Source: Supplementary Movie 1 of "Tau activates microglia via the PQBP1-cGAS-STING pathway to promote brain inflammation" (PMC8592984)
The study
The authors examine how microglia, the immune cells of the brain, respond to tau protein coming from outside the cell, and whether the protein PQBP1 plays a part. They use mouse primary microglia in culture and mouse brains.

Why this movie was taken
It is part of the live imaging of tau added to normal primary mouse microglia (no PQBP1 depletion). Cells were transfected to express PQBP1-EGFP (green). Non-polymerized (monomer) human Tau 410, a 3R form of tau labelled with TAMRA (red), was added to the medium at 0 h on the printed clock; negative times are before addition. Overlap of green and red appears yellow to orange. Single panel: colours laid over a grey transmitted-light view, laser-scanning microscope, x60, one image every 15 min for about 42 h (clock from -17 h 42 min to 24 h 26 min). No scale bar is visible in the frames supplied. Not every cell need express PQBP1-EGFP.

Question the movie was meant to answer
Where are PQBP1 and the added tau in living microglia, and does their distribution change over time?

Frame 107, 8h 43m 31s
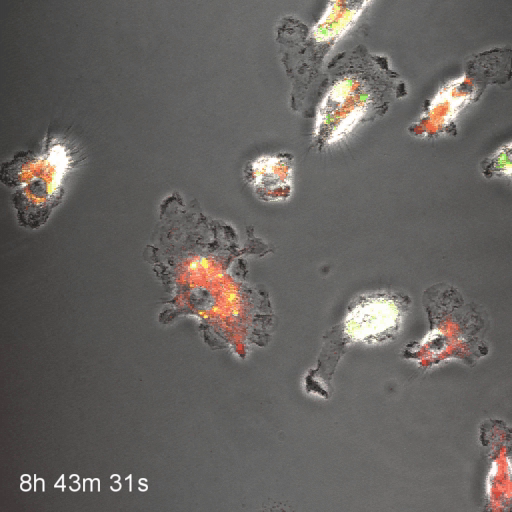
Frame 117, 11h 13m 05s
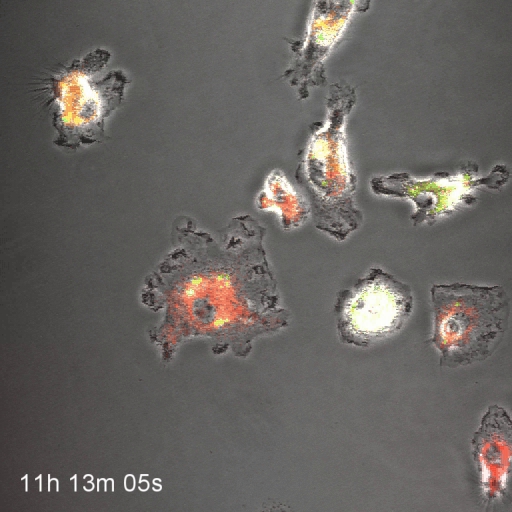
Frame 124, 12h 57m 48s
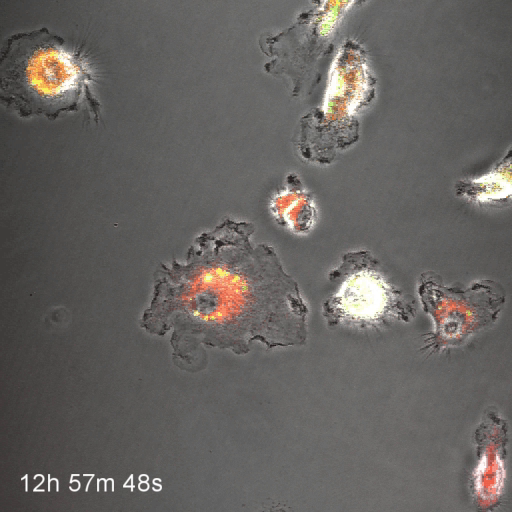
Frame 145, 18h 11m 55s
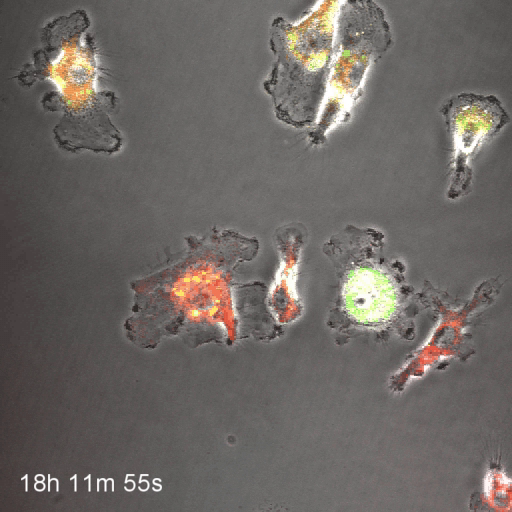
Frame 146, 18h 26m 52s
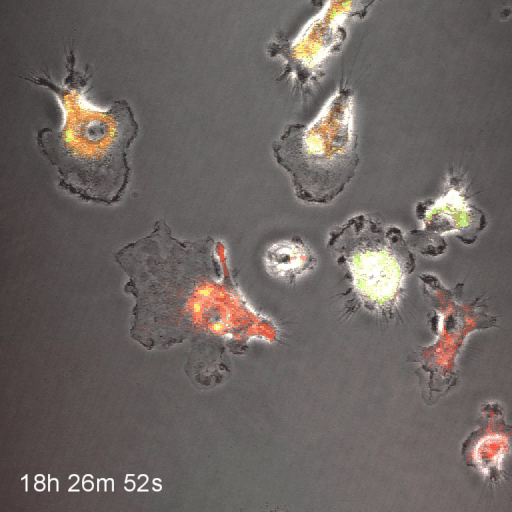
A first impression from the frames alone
An isolated, round, intensely tau-positive body appears in an otherwise tau-poor lamella. Seen: at 14h 28m a single compact TAMRA body, far larger and brighter than the fine lamellar specks in the notes, lies in the flat cell's lamella. It is not evident in sampled frames 125 or 135. Inference: it could be a newly captured tau-rich particle, a large macropinosome, a packet moved out of the central store, or material about to be shed. Each implies a different route for tau. A particle floating above the cell is also possible.

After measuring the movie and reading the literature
One-frame tau-filled ball in a microglia's flat edge
In one cell and one picture, about 14.5 hours after tau was added, a microglial cell shows a round tau-filled ball in its thin outer sheet; where it came from and where it went cannot be told from this movie.

What cannot be settled comes first. This is one body in one cell in one of 169 frames. No z-stack, membrane or lysosome marker exists, images are 15 minutes apart, and the overlay hides the transmitted image beneath the body. Its route is untested.

Microglia given soluble TAMRA-tau become red mainly around the nucleus, while the flat lamella stays almost red-free. At 14 h 28 min the large flat cell shows a round red body in its lamella. It is real: about 10 pixels wide, with red excess 110 against 3.5 in the surrounding lamella, covering several display blocks and many scan rows. It is not exceptionally bright, only as bright as strong parts of the cell's own store, near the display ceiling, and it has no green above that of red-only cells.

The reader saw only sampled frames. The full sequence shows no isolated body in 126-129 or 131-134. A tempting link is a round knob on the rim of the tau store in frame 131, nearer the store's centre. I tested it: EGFP-poor rim patches occur in 72 of 80 frames measured, so the knob does not identify the body. Inward movement, outward movement and disappearance all remain open.

Three explanations remain. A large endocytic or phagocytic body fits the round, neckless shape (about 40%). A knob or fold of tau-filled cytoplasm is nearly as likely (about 35%): swollen process tips in frames 152 and 161 have similar size and comparable brightness, although dark ruffles near this body carry little red. A drifting particle is possible (about 15%): free red particles occur in the medium in six sampled cases, though the four measured are smaller and dimmer.

The strictest test finds no match among 5 hits in Movie 2 and 2 in Movie 3, all viewed, and none before tau in Movie 1. Those movies use other tau preparations, so this is not a failed replication.

The paper does not mention the event. Fig. 2c skips this time. Figs. 2a and 5a already show round tau foci in fixed microglia, near the nucleus, and the text allows endosomes, phagosomes or ER. Endocytosis and macropinocytosis of monomeric tau are established in neurons, and LRP1-mediated monomer uptake in human microglia. What is left as new is a single unexplained ball, worth a note only.

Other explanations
1) Local knob, bleb or fold of tau-filled cytoplasm (about 35%). For: compact swellings at process tips reach similar size and brightness: frame 152 (another cell), 9.2 px, peak 108; frame 161, 10.8 px, peak 86; fold lines meet beside the body. Against: no red neck; dark ruffles nearby carry little red. The overlay hides the grey image under the body, so a phase bulge cannot be checked.
2) Particle on or above the cell (about 15%). For: free TAMRA-positive particles appear in the medium in six sampled cases (frames 78, 95, 103, 110, 121, 126), so chance overlap is possible, and one-frame visibility fits. Against: the four measured are smaller and dimmer (5.5-8.3 px, peak 45-71, against 12.6 px and 111 at the same threshold).
3) Packet leaving the store or about to be shed (about 8%). A patch at the same corner in 128 precedes it, but such patches are nearly always present, so this is no evidence; nothing was seen detaching.
4) Display or scan artefact (about 2%): shape, block count and contrast argue against it.

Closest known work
Nearest opened: PMC8592984 (source, passages and figures opened): round tau foci in microglia given the same tau, but fixed, perinuclear and, in Fig. 2a, PQBP1-positive. What is left as new is only one EGFP-free ball in a live cell's lamella in one frame.
PMC5896171 (passages opened): monomeric tau enters human neurons by endocytosis and macropinocytosis, with live tau vesicles; different cell type, no single large lamellar body.
PMC13053939 (passages opened): human iPSC-microglia take up monomer via LRP1; phagocytic cups seen with fibrils; not this event.
PMC6950897 (passages opened): tau oligomers and aggregates internalised by N9 microglia with actin remodelling; fixed cells.
PMC8355319 (abstract only): macropinosomes form from colliding ruffles; no tau.
PMC10204346 (abstract only): microglia degrade tau oligomer deposits via podosomes and filopodia.

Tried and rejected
Inward tracking 130 to 131: rejected as evidence, because rim patches occur in 72 of 80 frames. That automatic rule is imperfect: it misses none of the knobs at 128 or 131-134 but scored 0 in 126, 129 and 130, so patches are frequent, not constant.
A loose isolated-red detector gave far too many hits. A stricter one gave 34 in Movie 1, 230 in Movie 2 and 6 in Movie 3; most Movie 2 hits at that level were not viewed. A list for the flat cell's area gave 38 objects, mostly store fragments. The strictest test gave 2, 5 and 2 hits, all viewed. In frame 95 a separate red bead lies just off another cell's edge, the nearest look-alike, but it is outside the cell. The phase image under the body could not be read.

